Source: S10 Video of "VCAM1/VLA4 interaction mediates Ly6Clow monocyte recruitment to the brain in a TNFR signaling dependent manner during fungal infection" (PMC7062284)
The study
The authors infect mice intravenously with the yeast Cryptococcus neoformans, which causes meningoencephalitis, and use intravital microscopy through a craniotomy in anaesthetised mice to study monocytes in brain vessels.

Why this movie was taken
To watch monocytes, yeast and the vessel wall together in a live animal. The mouse is CX3CR1gfp/+, 18 h after 20x10^6 C. neoformans. Green is GFP in CX3CR1-expressing cells, mainly monocytes; this channel also picks up tissue autofluorescence. Red is C. neoformans (DsRed channel; the exact label is not stated for this movie). Blue is Alexa Fluor 647-BSA, marking the vessel, a postcapillary venule. Single merged panel, 40x water-immersion lens. The three channels are taken in sequence, about 0.2 s apart. The printed clock runs from 0 to about 69 min over 70 frames, so about 1 min per frame. A scale bar is drawn but its length is not readable.

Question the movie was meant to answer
Where are the yeast and the green cells relative to each other and to the vessel, and how do they behave over time?

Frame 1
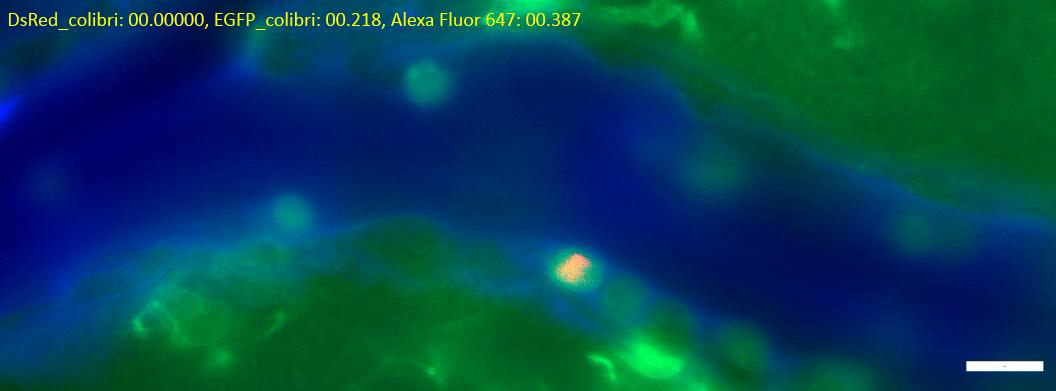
A brain postcapillary venule, its plasma marked by Alexa Fluor 647-albumin, runs between two stretches of tissue. In inflamed venules generally, activated endothelium displays adhesion molecules that slow passing monocytes, which then arrest, crawl and sometimes cross the wall. *C. neoformans* in blood can reach the brain as free yeast or, in the "Trojan horse" model, inside phagocytes. The movie can test whether yeast here travel with CX3CR1-GFP cells, and whether those cells stay, crawl, detach or leave the vessel.

At 18 h of infection, several rounded GFP-positive cells, probably monocytes, lie along both margins of the venule, and fainter ones sit out of focus, probably on the wall above or below the focal plane. One cell at the wall carries the only obvious yeast signal, ringed by GFP. The two channels were taken about 0.2 s apart, so their overlap argues against a cell moving in fast flow and suggests it is held at the endothelium. The yeast is probably internalised, but a widefield-like view cannot exclude one stuck to the surface or lying above or below the cell.

Outside the lumen, irregular, process-bearing GFP cells are probably microglia or perivascular macrophages, which also express CX3CR1; the diffuse parenchymal signal is largely autofluorescence. One frame cannot yet show adhesion or migration.

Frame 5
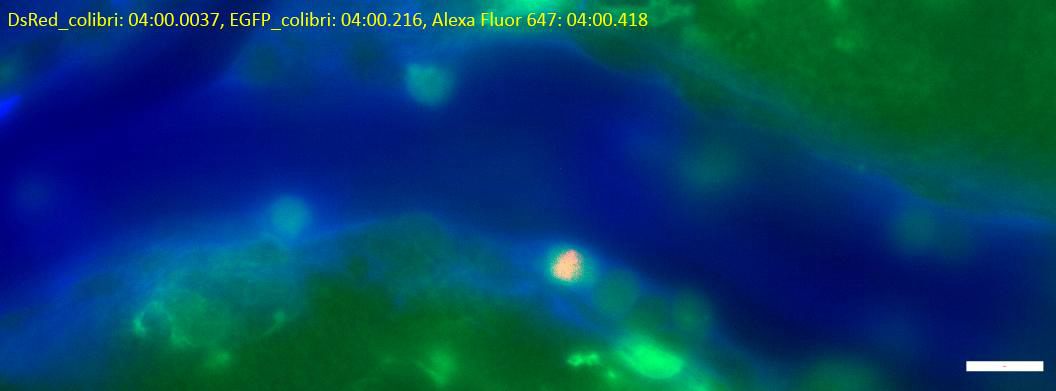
Most of the monocytes are firmly arrested on the endothelium, while at least one is crawling. Over four minutes, the rounded GFP cells on both walls keep their places despite the blood flow, so they are probably held by integrins on endothelial ligands such as ICAM-1 or VCAM-1, as in other inflamed venules. One of them goes from round to more irregular without moving off.

Downstream or upstream cannot be judged, but the last cell in the row trailing from the yeast-bearing cell creeps along the wall toward it by roughly one and a half cell diameters, fastest in the first two minutes and then slower as it closes on its neighbours. That pace fits intravascular crawling, not rolling. Attraction to the infected cell is possible, but one track cannot show it.

The yeast and its GFP cell shift at most slightly, and together, which strengthens the case for a stable association. No crossing of the wall is visible. Beside the vessel, a thin GFP-positive process changes shape, probably ordinary probing by a microglial cell or perivascular macrophage.

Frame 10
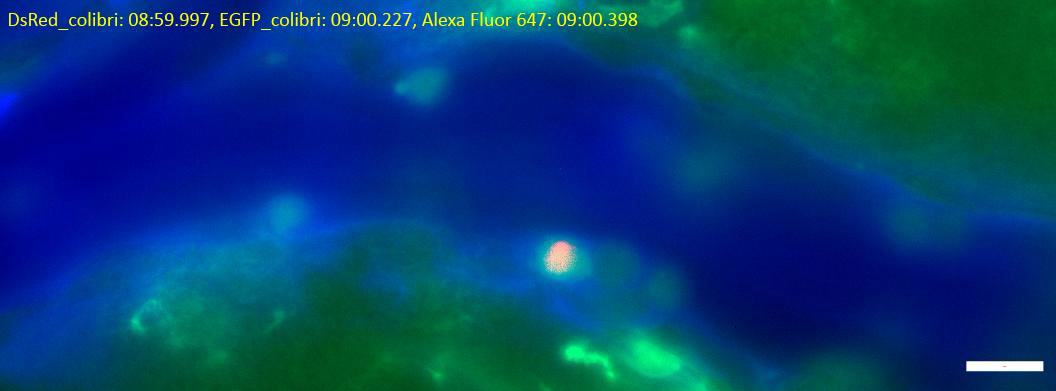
The arrested monocytes are starting to polarise and crawl. On the wall opposite the yeast-bearing cell, the monocyte that had become irregular pushes out a narrow protrusion along the endothelium over the last two minutes, probably an actin-driven leading edge, while its body barely moves.

In the row trailing the yeast-bearing cell, the last monocyte creeps about one more cell diameter, and its neighbour shifts toward the lumen side. The infected cell itself drifts about a third of a diameter the same way. The opposite cell's protrusion also points along the vessel in that direction, away from the yeast, which weakens the idea of attraction to the infected cell; flow or a shared endothelial cue could orient them all.

A small separate GFP-positive spot supports flow. It appears at 5 minutes about two diameters ahead of the opposite monocyte, rests, leaps one and a half diameters between 6 and 7 minutes, and rests again. That is too fast for the crawling seen here, so it is probably a shed cell fragment dragged along the wall by blood, in the direction the cells share. Its source is not seen.

The yeast stays off-centre within its GFP cell, and its brief dimming at eight minutes recovers, so probably reflects tilt or focus, not killing. No cell visibly crosses the wall.

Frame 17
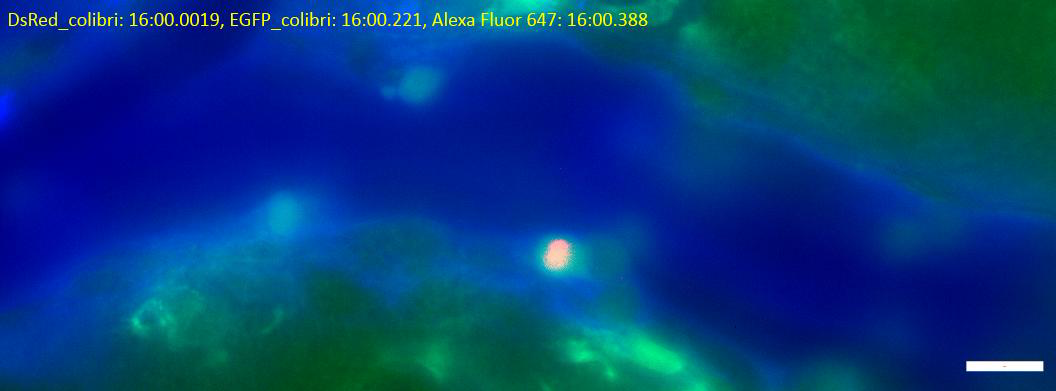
The monocytes keep patrolling the venule wall at different speeds, while the infected cell stays anchored. The last cell in the trailing row reaches its neighbour by about 11 minutes, then edges around that cell's lumen side, moving roughly one diameter over the interval and becoming fainter. It has probably climbed out of focus around a stationary cell. Since other faint cells and a perivascular process blur too, focal drift may contribute, and detachment is not shown.

The two nearer neighbours hold still, so crowding beside the yeast-bearing cell has not become a general convergence on it. A very faint, out-of-focus GFP cell creeps more than two diameters in the shared direction, probably on the vessel's upper or lower surface, and by 16 minutes merges in view with the other bright monocyte on the infected cell's wall. Its pace is similar to that of the wall crawlers, so it is probably adherent too.

On the opposite wall, the monocyte's protrusion persists and ends in a small bulb joined by a narrow neck, yet its body hardly advances, suggesting probing with firm rear adhesion. The yeast remains with its GFP cell; no exit from the vessel is visible.

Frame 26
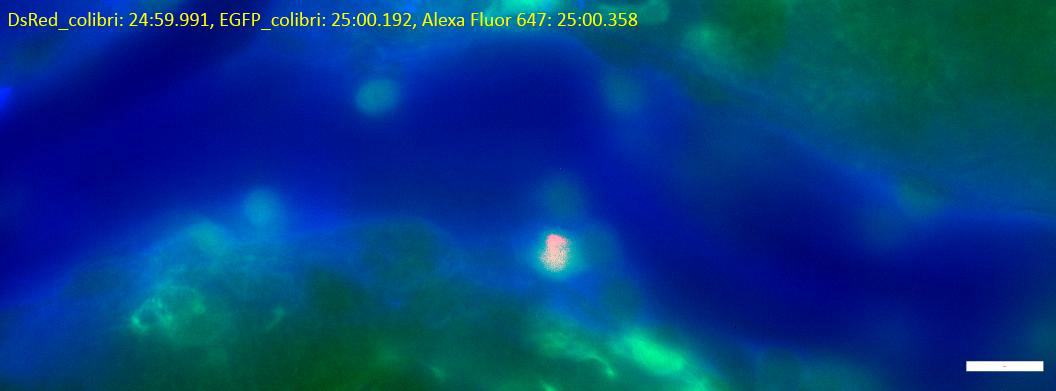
More monocytes switch from arrest to crawling, while the infected cell stays anchored. The monocyte on the opposite wall loses its necked bulb by 17 minutes. A small GFP-positive spot then rests about two diameters ahead of it until 20 minutes, leaps two more diameters in the shared direction within a minute, and blurs away. It is probably the shed bulb, dragged along the wall by blood; a tether stretched that far is unlikely. The cell body, still oval, advances about one diameter, mostly after 22 minutes, as if its rear adhesions had finally released.

Behind it on the same wall, another cell sharpens at the vessel edge, flattens into a crescent around 20 minutes and travels about two diameters in the shared direction, then shortens and stops on the lumen side. It probably follows the curved wall; its blurred start rules out judging whether it crossed.

On the infected cell's wall, one apparent cell resolves into two from about 20 minutes. The very faint cell had merged with it by 16 minutes, so this is more likely that monocyte passing across than a division.

The faint cell that rounded its neighbour now passes along the infected cell's lumen side, so detachment looks wrong. No yeast transfer is seen; the yeast stays with its host, and no exit is evident.

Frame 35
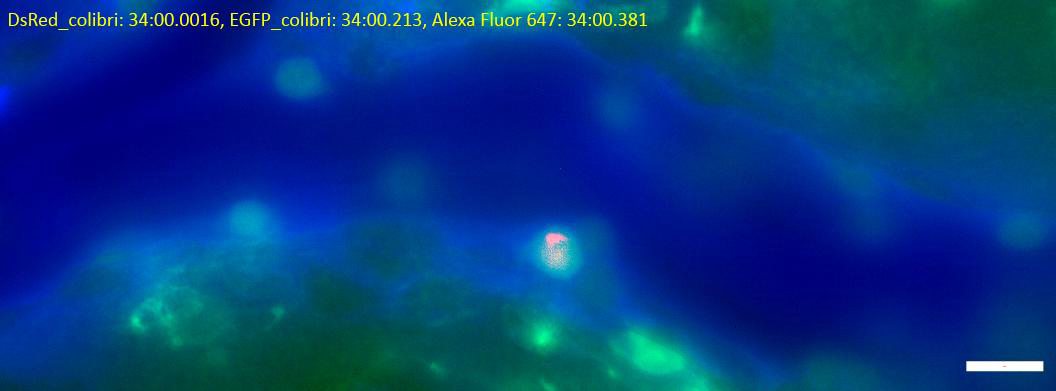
Crawling now dominates while the infected cell stays anchored. The faint monocyte that passed it travels on at a fairly steady pace, covering about four cell diameters in nine minutes, with no visible yeast signal. This contact was evidently transient, with no sign of recruitment or yeast transfer. If monocytes are about 10 µm wide, that is 4–5 µm/min, which fits crawling, not rolling.

The monocyte on the opposite wall jumps nearly a diameter in the first minute, then creeps about another, probably through cycles of adhesion release and regrip. Of the two that separated, one stays and the other moves along the wall until it is lost, supporting overlapping cells over division; loss of focus, detachment or crossing could explain its disappearance. A new monocyte enters along the opposite wall in the shared direction.

The yeast stays with its host, its brightest part flattening slightly, perhaps by rotation. Just outside the vessel, a wavy GFP-positive process condenses into a compact bright spot, possibly retraction by a microglial cell or perivascular macrophage, though focus may contribute.

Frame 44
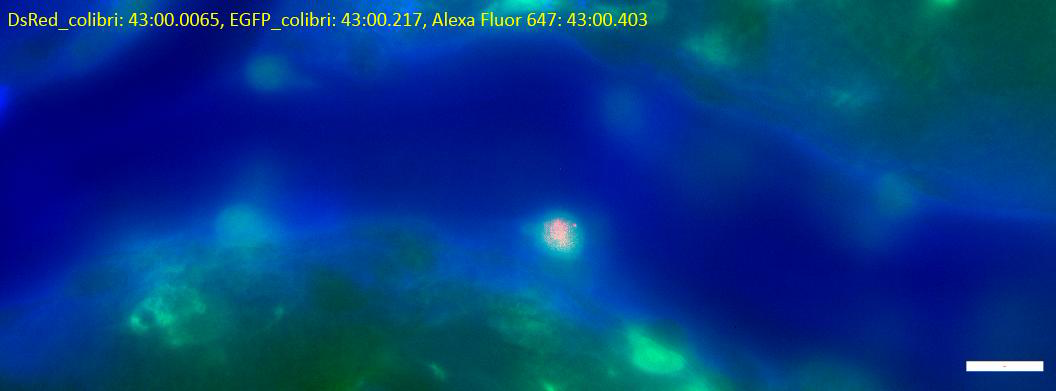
The infected cell, anchored until now, is repositioning. It moves toward the lumen by roughly 0.4 of a cell diameter, mainly after 38 minutes, and its yeast moves with it. Its GFP-positive edge draws into a point along the wall in the shared direction, so the cell is probably polarising, not simply coming loose. Its faint trailing neighbours become hard to see beside it. Between 40 and 42 minutes the yeast signal loses its bright lumen-side cap and becomes rounder, leaving a small speck at its edge. Rotation of the cell or its cargo is a likely cause; breakup of the yeast or a focus change is possible, and none of this shows killing.

The faint monocyte keeps crawling away, covering about three and a half diameters to reach the lumen side of a slow-moving monocyte further along that wall. Opposite, the slow crawler advances about three quarters of a diameter with a tail trailing behind it, probably a uropod still gripping endothelium. The newcomer moves more than two and a half diameters in three minutes, then slows near other faint cells. Another monocyte enters at 41 minutes on the opposite side, at the end toward which the cells crawl, and heads the same way.

The compact perivascular spot disperses, so it was transient, though focus fluctuates. No crossing is evident.

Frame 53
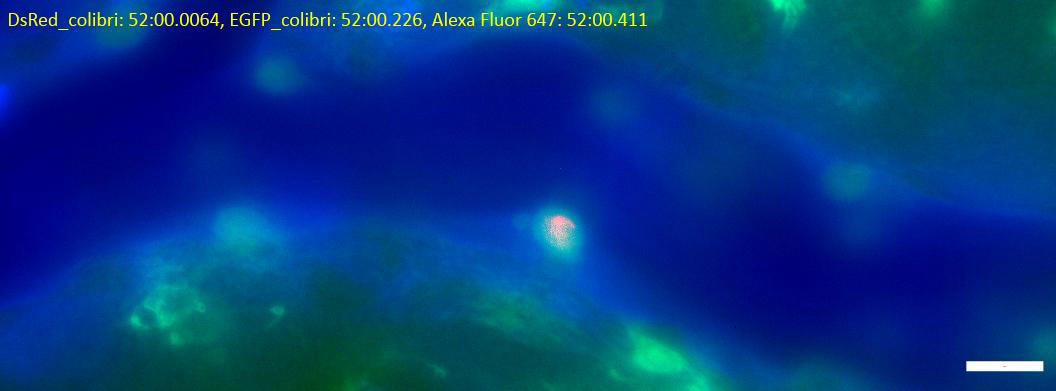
The infected cell has gripped the wall again instead of leaving it: last interval's shift largely stops, and it stays within a fraction of a diameter for nine minutes. Its pointed front, facing the direction the other cells crawl, narrows into a small GFP-positive knob by 51 minutes, probably a probing protrusion. The yeast's bright lumen-side cap returns within a few minutes and persists, so rotation or a focus change now looks likelier than breakup. Its survival remains untested.

The other monocytes alternate between pausing and crawling. On the opposite wall, the newcomer that had slowed beside fainter cells sits still until about 48 minutes, then advances roughly one diameter, rounding and sharpening as it goes. Further along, the monocyte that entered at 41 minutes pauses, then from about 46 minutes crawls some two diameters and leaves the view; a second appears behind it. The faint cell leaves the lumen side of its slow neighbour, advances about a diameter, mainly between 44 and 49 minutes, then stalls. The slow crawler slips back slightly toward its tail, as if its uropod still grips while its front loses hold. No cell visibly exits through the vessel wall.

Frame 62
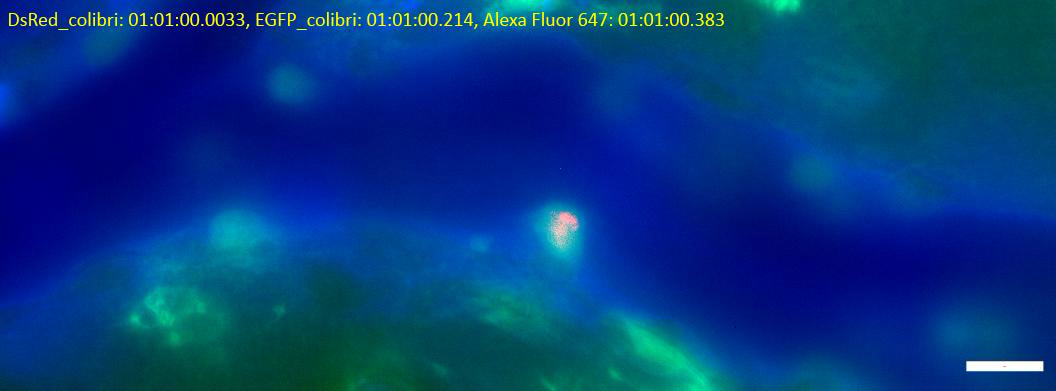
Crawling monocytes keep arriving along the venule while the infected cell stays gripped to the wall. A blurred GFP cell enters on the trailing side, probably on the vessel's upper or lower surface, and covers about two diameters in the shared direction. A fainter lobe appears behind it from about 58 minutes, probably a second, overlapping cell.

On the opposite wall, the cell that last advanced moves nearly another diameter, mostly after 58 minutes, and a faint cell becomes visible behind it. At the end toward which the cells crawl, another monocyte slides past the stationary one there from about 57 minutes and reaches the edge of view by 61. The slow crawler instead slips back by about a third of a diameter overall, mainly after 58 minutes, toward its tail. This supports a held uropod and failing front grip.

The infected cell's knob is gone by about 57 minutes. At 61 minutes a small GFP spot appears abruptly on the wall two diameters ahead of it, with none visible in the minutes between. It may be a passing fragment rather than a piece of this cell. The yeast only shifts its outline inside its host, as with rotation. Outside the vessel, a probable perivascular macrophage elongates along the wall by 55 minutes, though focus may contribute. No exit is evident.

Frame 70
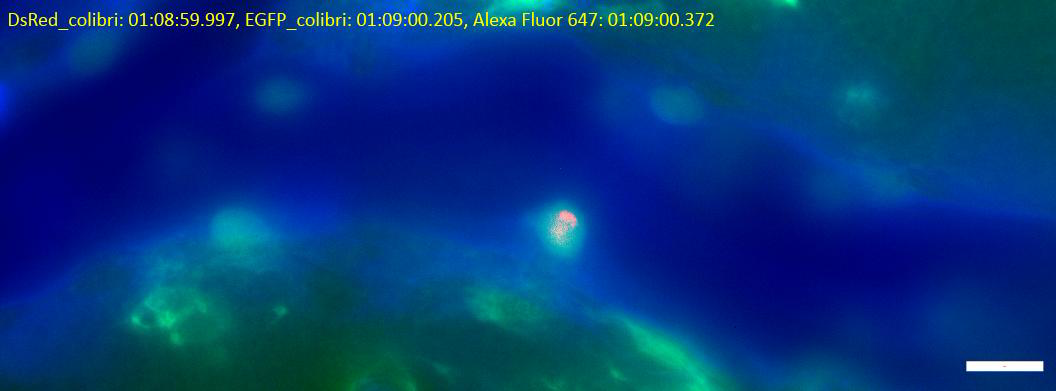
Monocytes crawl in bursts while the infected cell stays anchored to the end. On the opposite wall, the cell that last advanced covers nearly four diameters in the shared direction. It moves mostly between 62 and 66 minutes, rounded, then slows and becomes oval as it nears a very faint cell. This fits adhesion release followed by regrip. Two faint cells become clearer behind it, probably further wall-bound monocytes. The faint monocyte that stalled after passing the infected cell also resumes, advancing about three quarters of a diameter.

The slow crawler stops slipping back, edging forward and lumenward by about a quarter diameter each way, so its front has probably regained grip. The blurred newcomer near the infected cell's wall softens into a broad glow that persists, so it has more likely left focus than detached.

The small GFP spot ahead of the infected cell rests for a minute, leaps about three diameters along the wall at 63 minutes, and is gone a minute later. Its stop-and-leap motion resembles the earlier spots and fits debris dragged by blood. The infected cell keeps its yeast. Outside the opposite wall, diffuse GFP condenses into a spot, perhaps a resident macrophage process or a focus change. Across 69 minutes, no yeast transfer or definite exit was seen; yeast survival remains unknown.

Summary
Monocytes grip the venule wall, probably through integrins, then crawl in bursts, while one GFP cell holds a yeast at the endothelium throughout. At 0 min, rounded GFP cells line both margins and most are arrested. By 9 min, one opposite the infected cell extends a protrusion. It advances after 22 min, reaches about three diameters from its start by 34 min, adds less than one more by 43 min, then slips back slightly before regripping. A faint monocyte passes the infected cell by 25 min and continues at roughly one diameter every two minutes until about 43 min. Others enter later, and one covers nearly four diameters after 61 min. Net crawling shares one direction along the vessel. Small GFP-positive spots leap the same way by one and a half to three diameters within a minute, so this is probably downstream, though no flow marker proves it. The infected cell stays at its wall site but shifts lumenward by about one diameter in total, partly at 38–43 min, with its yeast. Its trailing neighbours are no longer distinct by 48 min; departure, crossing, focus or overlap could explain this.

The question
The movie answers it partly. The single obvious yeast coincides with a GFP cell, probably a monocyte, at the venule margin at 0, 9, 34, 52 and 69 min, and the two shift together. That strongly supports a stable association and probably uptake, although without optical sections a surface-bound yeast remains possible. Other GFP cells carry no obvious yeast; they arrest or crawl along the wall, and contact with the infected cell brings no lasting recruitment or visible transfer. Comparing 9, 34 and 69 min shows the crawling best. No definite exit, release or killing is seen, so the movie supports carriage to the wall but does not show brain entry.

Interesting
1. The infected cell crawls less than several yeast-free neighbours. A yeast load might stiffen the cell or strengthen adhesion, but some yeast-free cells also barely move, and in another movie of this study (S9) a yeast-bearing monocyte crawls about four diameters in 17 min. Load alone therefore does not prevent crawling. Confidence is low. Track many infected and uninfected monocytes, include bead-loaded controls, and block VLA-4 and LFA-1 separately.

2. Three small GFP spots, near 5, 17 and 61 min, rest on the wall, then leap ahead. One follows the loss of a crawler's necked bulb, so crawling monocytes probably shed pieces that blood drags downstream. Confidence is moderate for free fragments and low for their source. Faster imaging with a membrane dye and a flow marker would test this.

3. Albumin-channel signal in tissue beside the opposite wall nearly triples and then levels off by about 50 min, while the lumen brightens early by about a third and then holds or falls. Bleaching of autofluorescence cannot raise that channel, so slow barrier leakage is plausible; out-of-focus light or display settings could contribute. Confidence is low to moderate. Measure raw albumin away from the vessel, against uninfected mice and dextrans of different sizes.

